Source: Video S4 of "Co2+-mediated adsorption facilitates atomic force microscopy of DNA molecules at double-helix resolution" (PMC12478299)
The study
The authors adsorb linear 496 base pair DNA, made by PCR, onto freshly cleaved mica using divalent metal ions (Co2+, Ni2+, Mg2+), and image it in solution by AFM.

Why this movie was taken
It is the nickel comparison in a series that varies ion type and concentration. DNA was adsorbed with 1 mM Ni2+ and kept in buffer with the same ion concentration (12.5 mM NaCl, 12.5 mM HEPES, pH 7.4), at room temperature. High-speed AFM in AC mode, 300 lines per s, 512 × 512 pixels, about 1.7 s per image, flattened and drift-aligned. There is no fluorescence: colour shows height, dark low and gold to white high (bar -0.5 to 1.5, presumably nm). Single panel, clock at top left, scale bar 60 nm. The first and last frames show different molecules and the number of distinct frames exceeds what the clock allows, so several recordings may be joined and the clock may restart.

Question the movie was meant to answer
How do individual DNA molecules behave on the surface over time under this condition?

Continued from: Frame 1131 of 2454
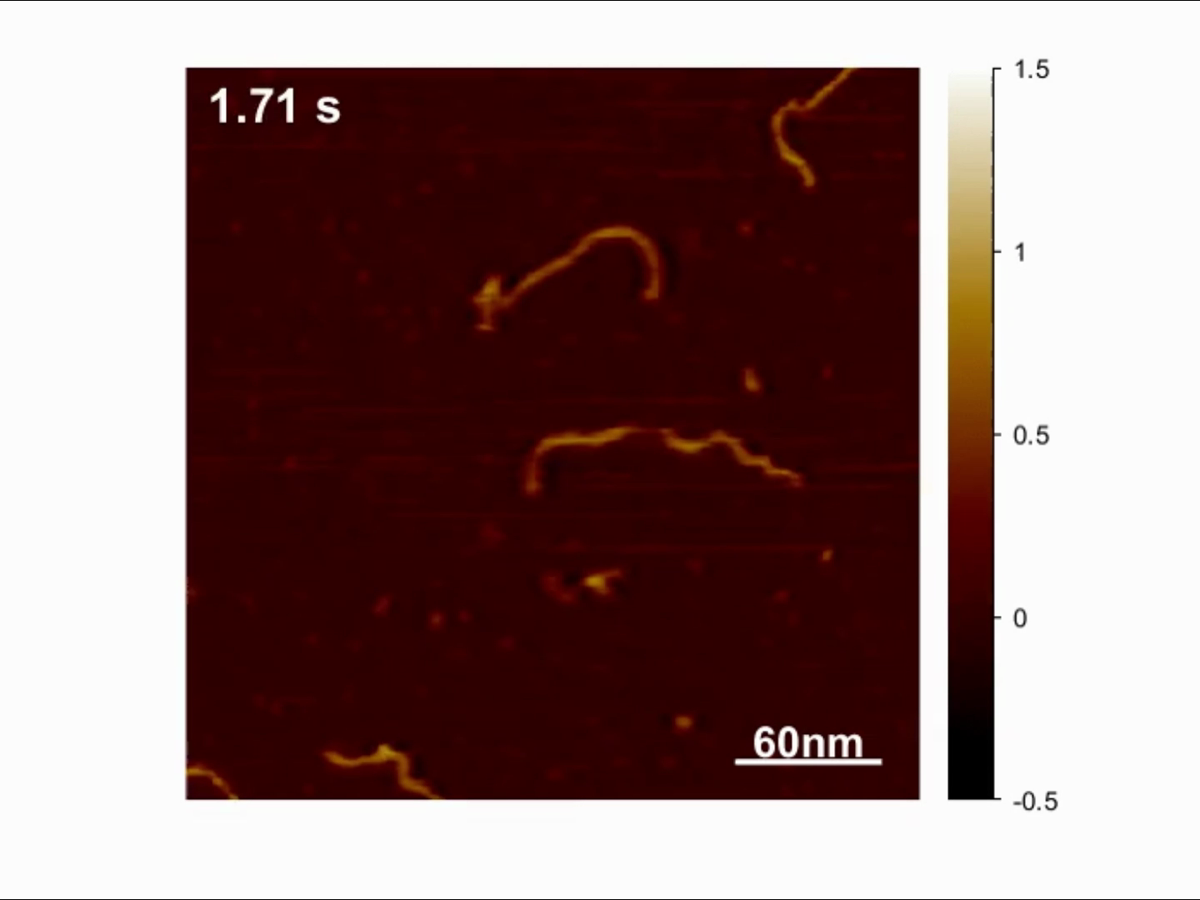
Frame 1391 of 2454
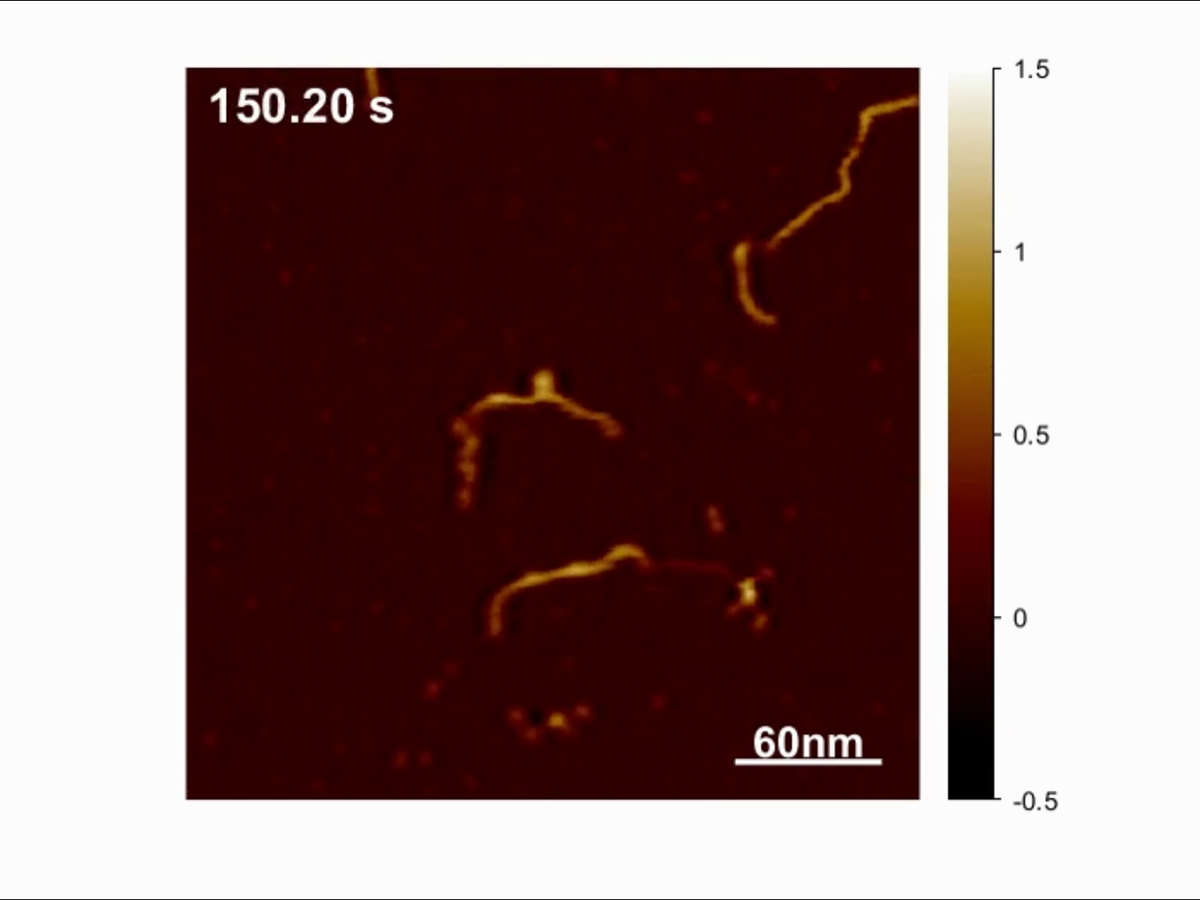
The DNA keeps its hold on the mica for 150 s while loosely held stretches fold. The arched duplex's tufted end opens into a leg by 5 s, so that compaction was reversible. Its body kinks by 75 to 77 s, and between 79 and 82 s the crest gathers into a knob, tallest at 87 s, as the right arm splays outward. The knob persists to 150 s; it is probably duplex pinched into a tight loop, perhaps stabilised by Ni2+, though a particle could look similar.

The central duplex's low link fills in by 5 s, but other low gaps appear and refill, one 90 to 100 nm from its left end at 19 s and one near 35 to 40 nm at 26 s. Low spots that wander like this favour mobile segments over one fixed break. A hump appears at 99 s, and from about 104 s a low gap stays 75 to 85 nm from the left end. Between 147 and 150 s the stretch beyond it collapses into a tall, compact spot, joined to the left half only by a faint line about 40 nm long. That line could be mobile duplex or stretched single strand. The last gap is not where the first link lay, so the movie gives no clear support for one nicked weak site, and tip pushing could contribute.

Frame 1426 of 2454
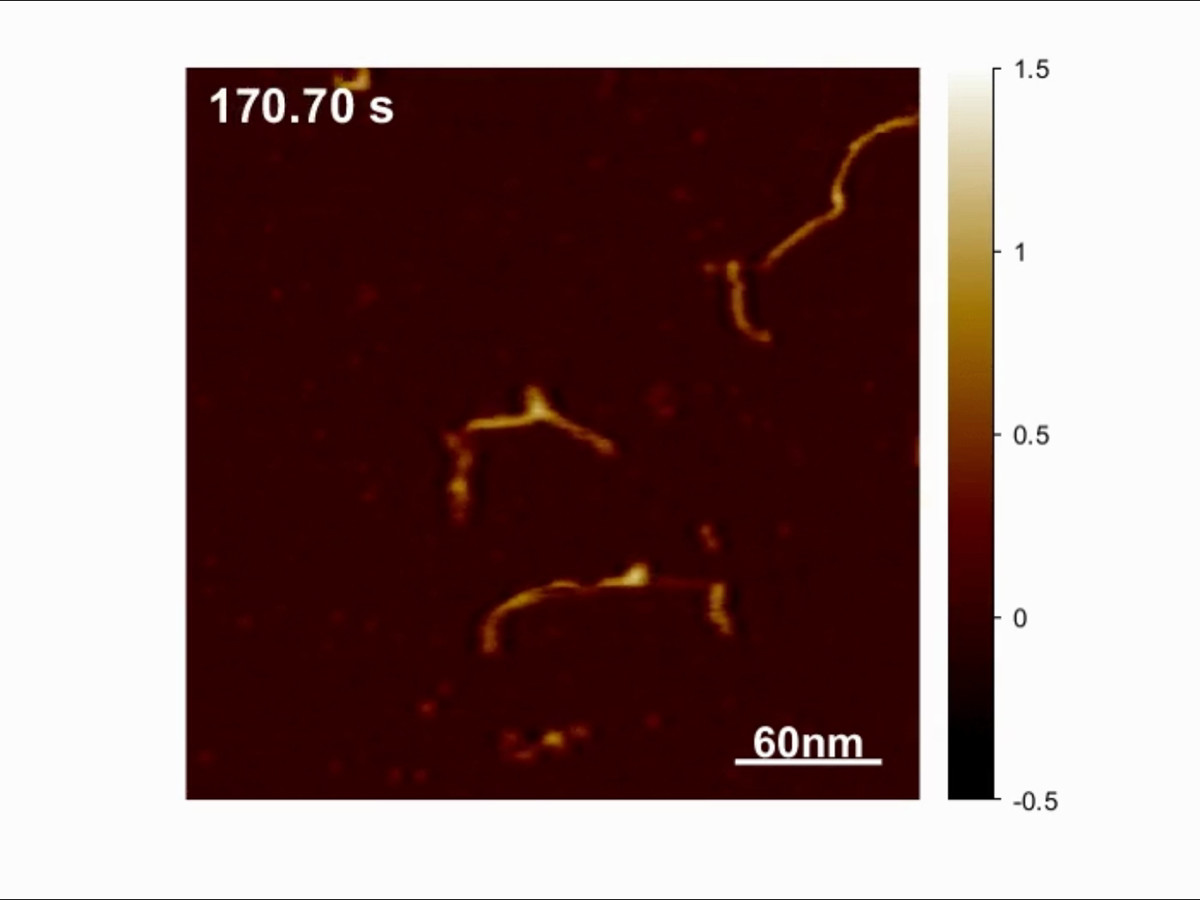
The central duplex trades one compaction for another while both its parts stay on the mica. By 162 s its tall end spot has opened into a jagged leg about 20 nm long, while the hump on its left half has pulled up into a knob that persists to 171 s. Ion bridges probably broke and re-formed at both places, but tip pushing could also drive these changes.

The faint line between them stays in every image, lies slightly across the scan direction and shortens from about 40 to 25 nm as its ends shift. That makes a scan streak unlikely and favours a real tether. Its height, about a quarter of the neighbouring duplex, fits stretched single strand or a weakly held mobile duplex; this movie cannot separate them.

The arched duplex keeps its pinched crest, now about 90 s old, so this fold is far more stable than the end spot. At the upper right, the long strand's zigzag relaxes into a smoother curve, showing that bound DNA can also shed sharp bends.

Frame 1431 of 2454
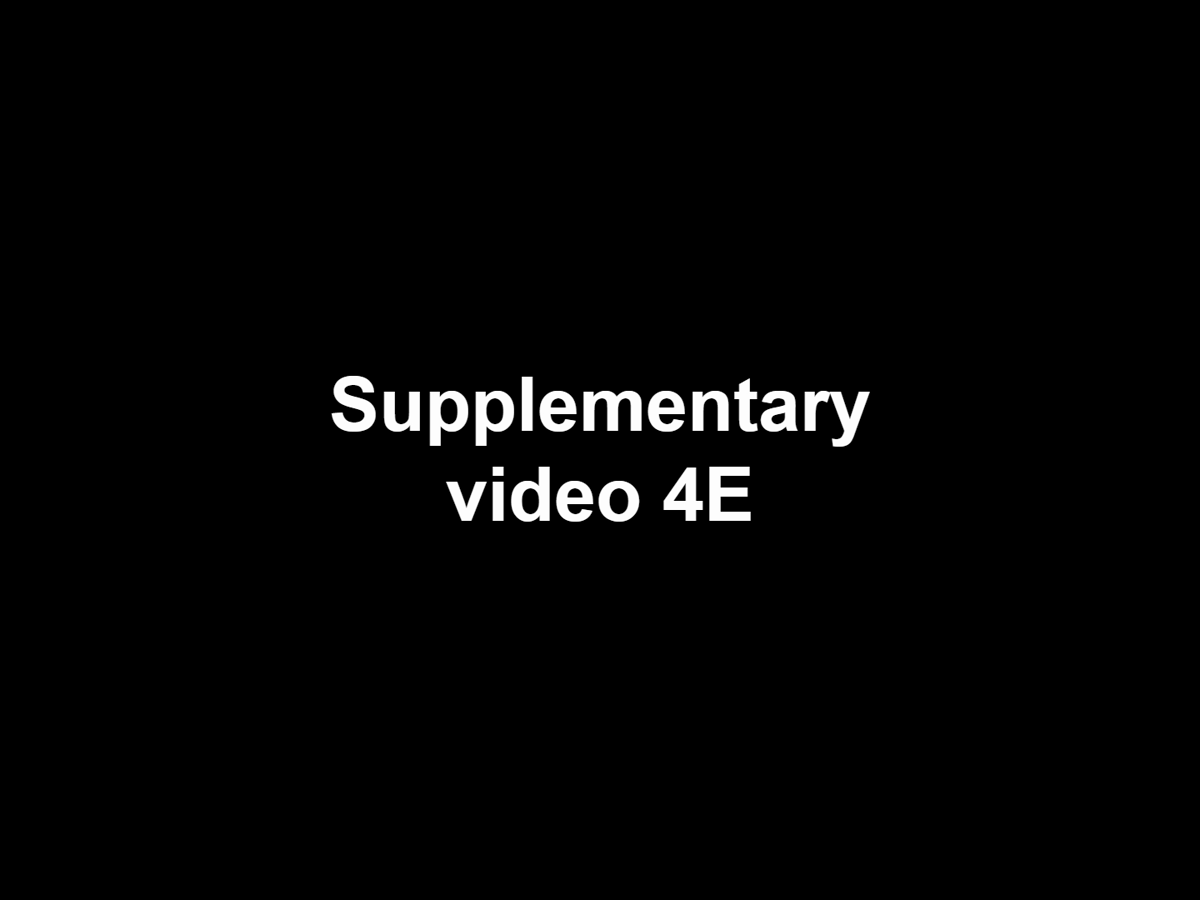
The DNA makes no readable change here: the fourth recording ends and a title card for video 4E replaces it, so these molecules did not desorb. When last seen at 170.7 s, the arched and central duplexes were still bound. The arched duplex kept its pinched crest, and the faint tether still joined the two parts of the central one. Whether that tether would have rejoined as ordinary duplex or parted is left open.

Across the four recordings so far, long molecules mostly stay on the mica while ends, loops and weakly held stretches bend, fold and sometimes reopen. That repetition in separate populations makes a partial, reversible grip more convincing than any single molecule could, and probably reflects many weak divalent-ion bridges. In other work, DNA on Ni2+-treated mica also resisted complete release in high Na+ and dangled from the surface instead (PMC8399889). Tip pushing was present throughout, so repetition does not exclude it. The card again names no ion or concentration, so 4E may be a repeat or a different condition, with new molecules.

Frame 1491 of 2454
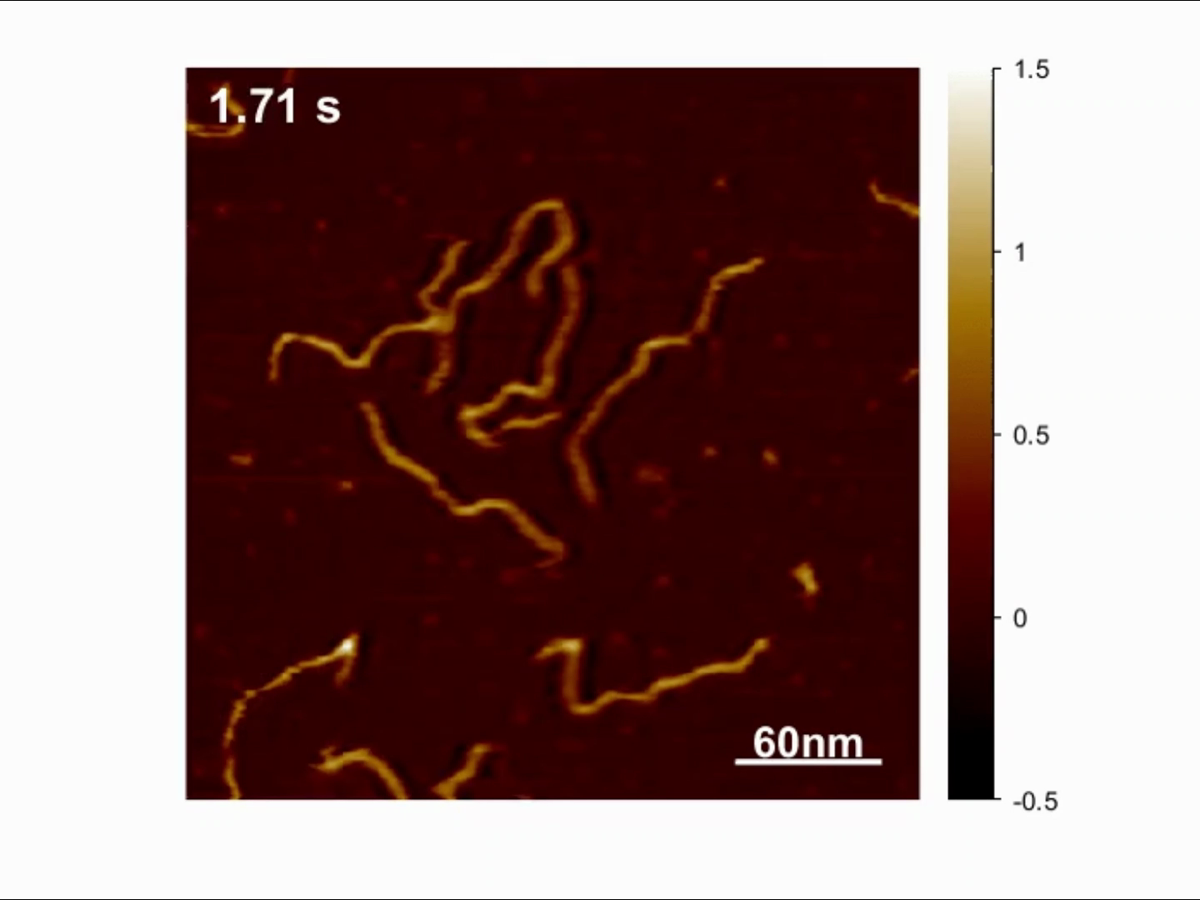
A new population of DNA lies on the mica at 1.71 s, much of it extended and held still enough to trace smoothly, which fits many ion bridges along each duplex. The grip is still uneven: the lower-left strand is jagged along its body and has a tall knob at its end, probably mobile and folded DNA respectively.

The branched object is probably two duplexes. Its long through-path, about 200 nm, exceeds the expected 170 nm for one molecule, whereas two molecules bending away from each other at the junction would each trace to about 130 nm. The strand to its right, hairpinned at its lower end, and the long zigzag strand beyond also measure about 130 to 135 nm.

These lengths recur across the recordings, so they probably mark whole 496-base-pair molecules. Smoothing, scale error or a somewhat shortened helix would explain the shortfall from 170 nm better than hidden folds. Whether the junction separates will test the two-duplex reading.

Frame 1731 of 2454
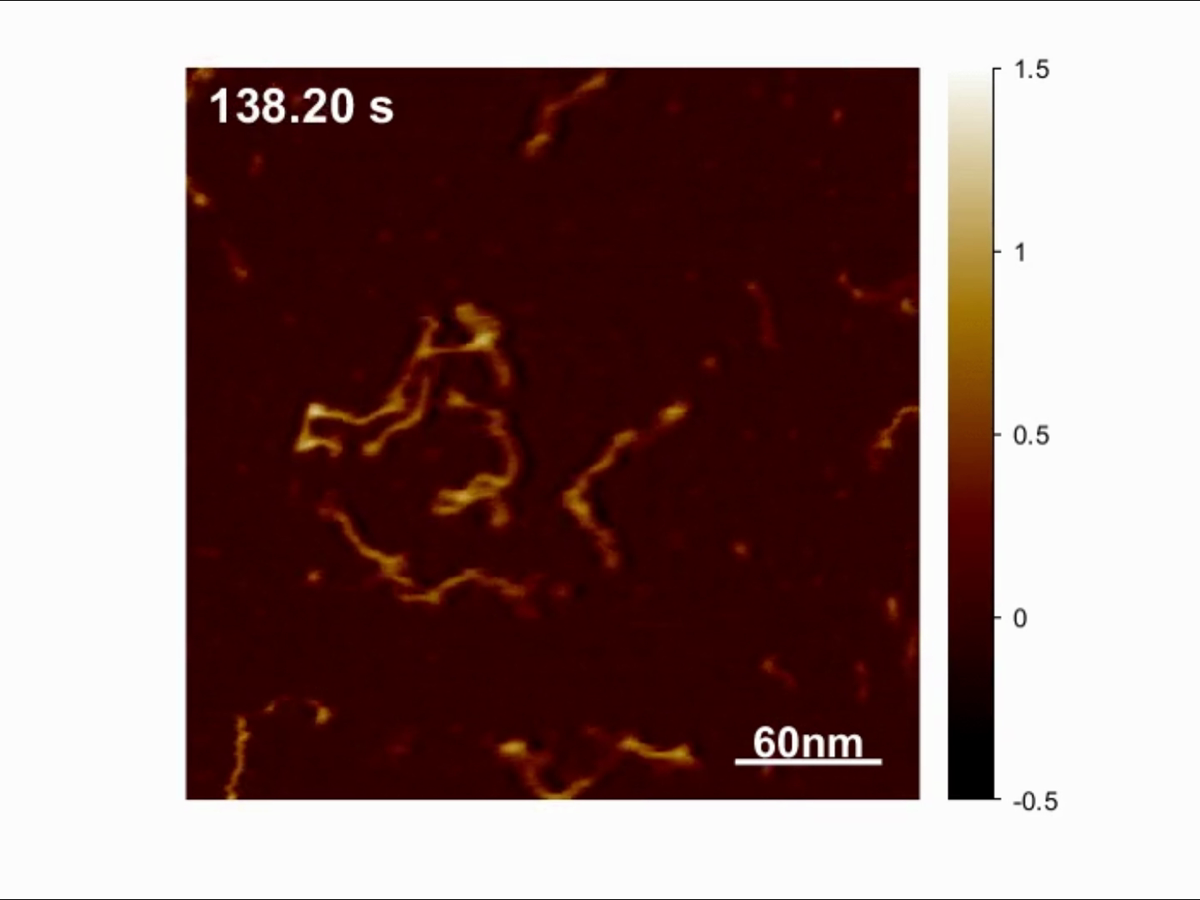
Most of the DNA stays bound through 138 s but keeps reshaping, mainly at its ends. The strand below the branched object holds its left half on course while its right end curls into a compact spot by 22 s, opens from 36 s into a hook, folds by 53 s into a loop or bundle, and at 87 s unfolds into a wave that never packs up fully again. Such cycling fits ion bridges breaking and re-forming along a loosely held end.

The branched pair never clearly separates: its contact becomes a side-by-side stretch within 10 s and keeps shifting. Two nearly parallel strands support two duplexes but do not prove it. A tall knob gathers at the pair's apex at about 107 s and opens again by 137 s, so even a tall fold can reverse. The neighbouring hairpin loosens by 48 s, then closes by 60 s into a taller bundle that persists, perhaps ion-bridged.

The right-hand zigzag strand keeps its lower bend but loses roughly 50 nm of visible length from its upper end, which swings and thins from about 5 s and turns beaded by 43 s. Only a small knob forms there, so mobility or breakage is as plausible as folding. Strands also look rougher by the end, consistent with weaker grip, tip pushing or tip wear.

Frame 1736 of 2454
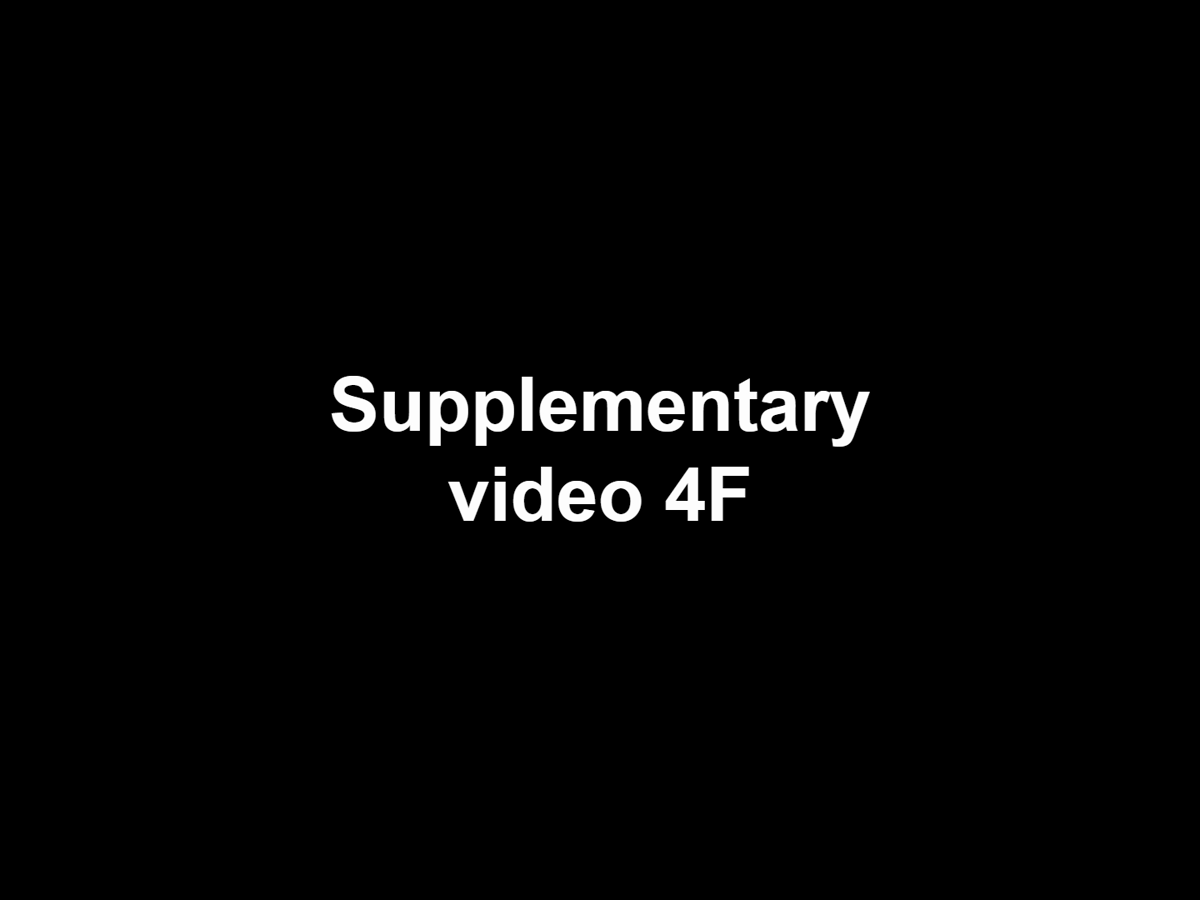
The DNA makes no readable change here: the fifth recording ends and a title card for video 4F follows, so these molecules did not desorb. When last seen at 138 s, the branched pair was still in contact and the neighbouring hairpin still bundled, so neither the two-duplex reading nor the bundle's reversibility was settled.

The shortened zigzag strand offers one clue to its missing length. Its end piece hangs on by a low, faint link, and a small spot and a thin, low strand lie beyond it, reaching about 60 nm from its tip. These could be parts of the lost 50 nm, briefly held or broken away, although unrelated fragments are possible.

A fifth population thus again retains most of its DNA while ends rearrange, supporting a partial, reversible grip without excluding tip pushing. The card still names no ion or concentration.

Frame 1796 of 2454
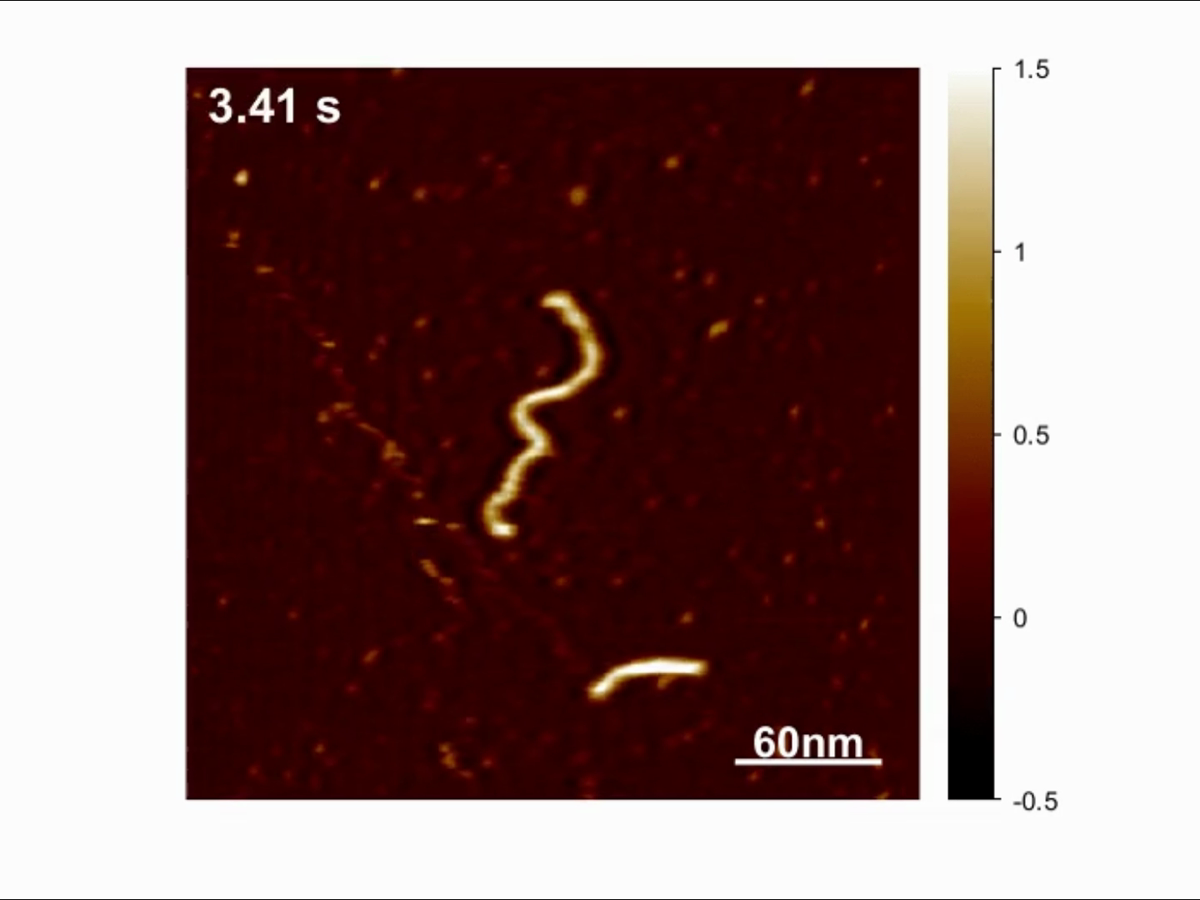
A sparser population opens this sixth recording, at 3.41 s, and its main duplex is held along its whole length. The central molecule traces smoothly to about 140 nm without gaps, so it is probably one 496-base-pair duplex with ion bridges spread along it; its slightly rougher lower half and taller hooked tip suggest looser grip there. Its tight bends could be thermal shapes trapped at binding or kinks helped by Ni2+.

The short rod below is only about 50 nm long yet taller, reaching the top of the height scale. That favours duplex folded or bundled on itself over a simple fragment, and its unfolding would settle this.

A low, broken trail runs diagonally for over 200 nm toward the rod. It could be barely held, mobile DNA, single strand, or material collected along a surface flaw; its length exceeds one duplex. The low molecule count cannot be read as desorption, since this is a new field.

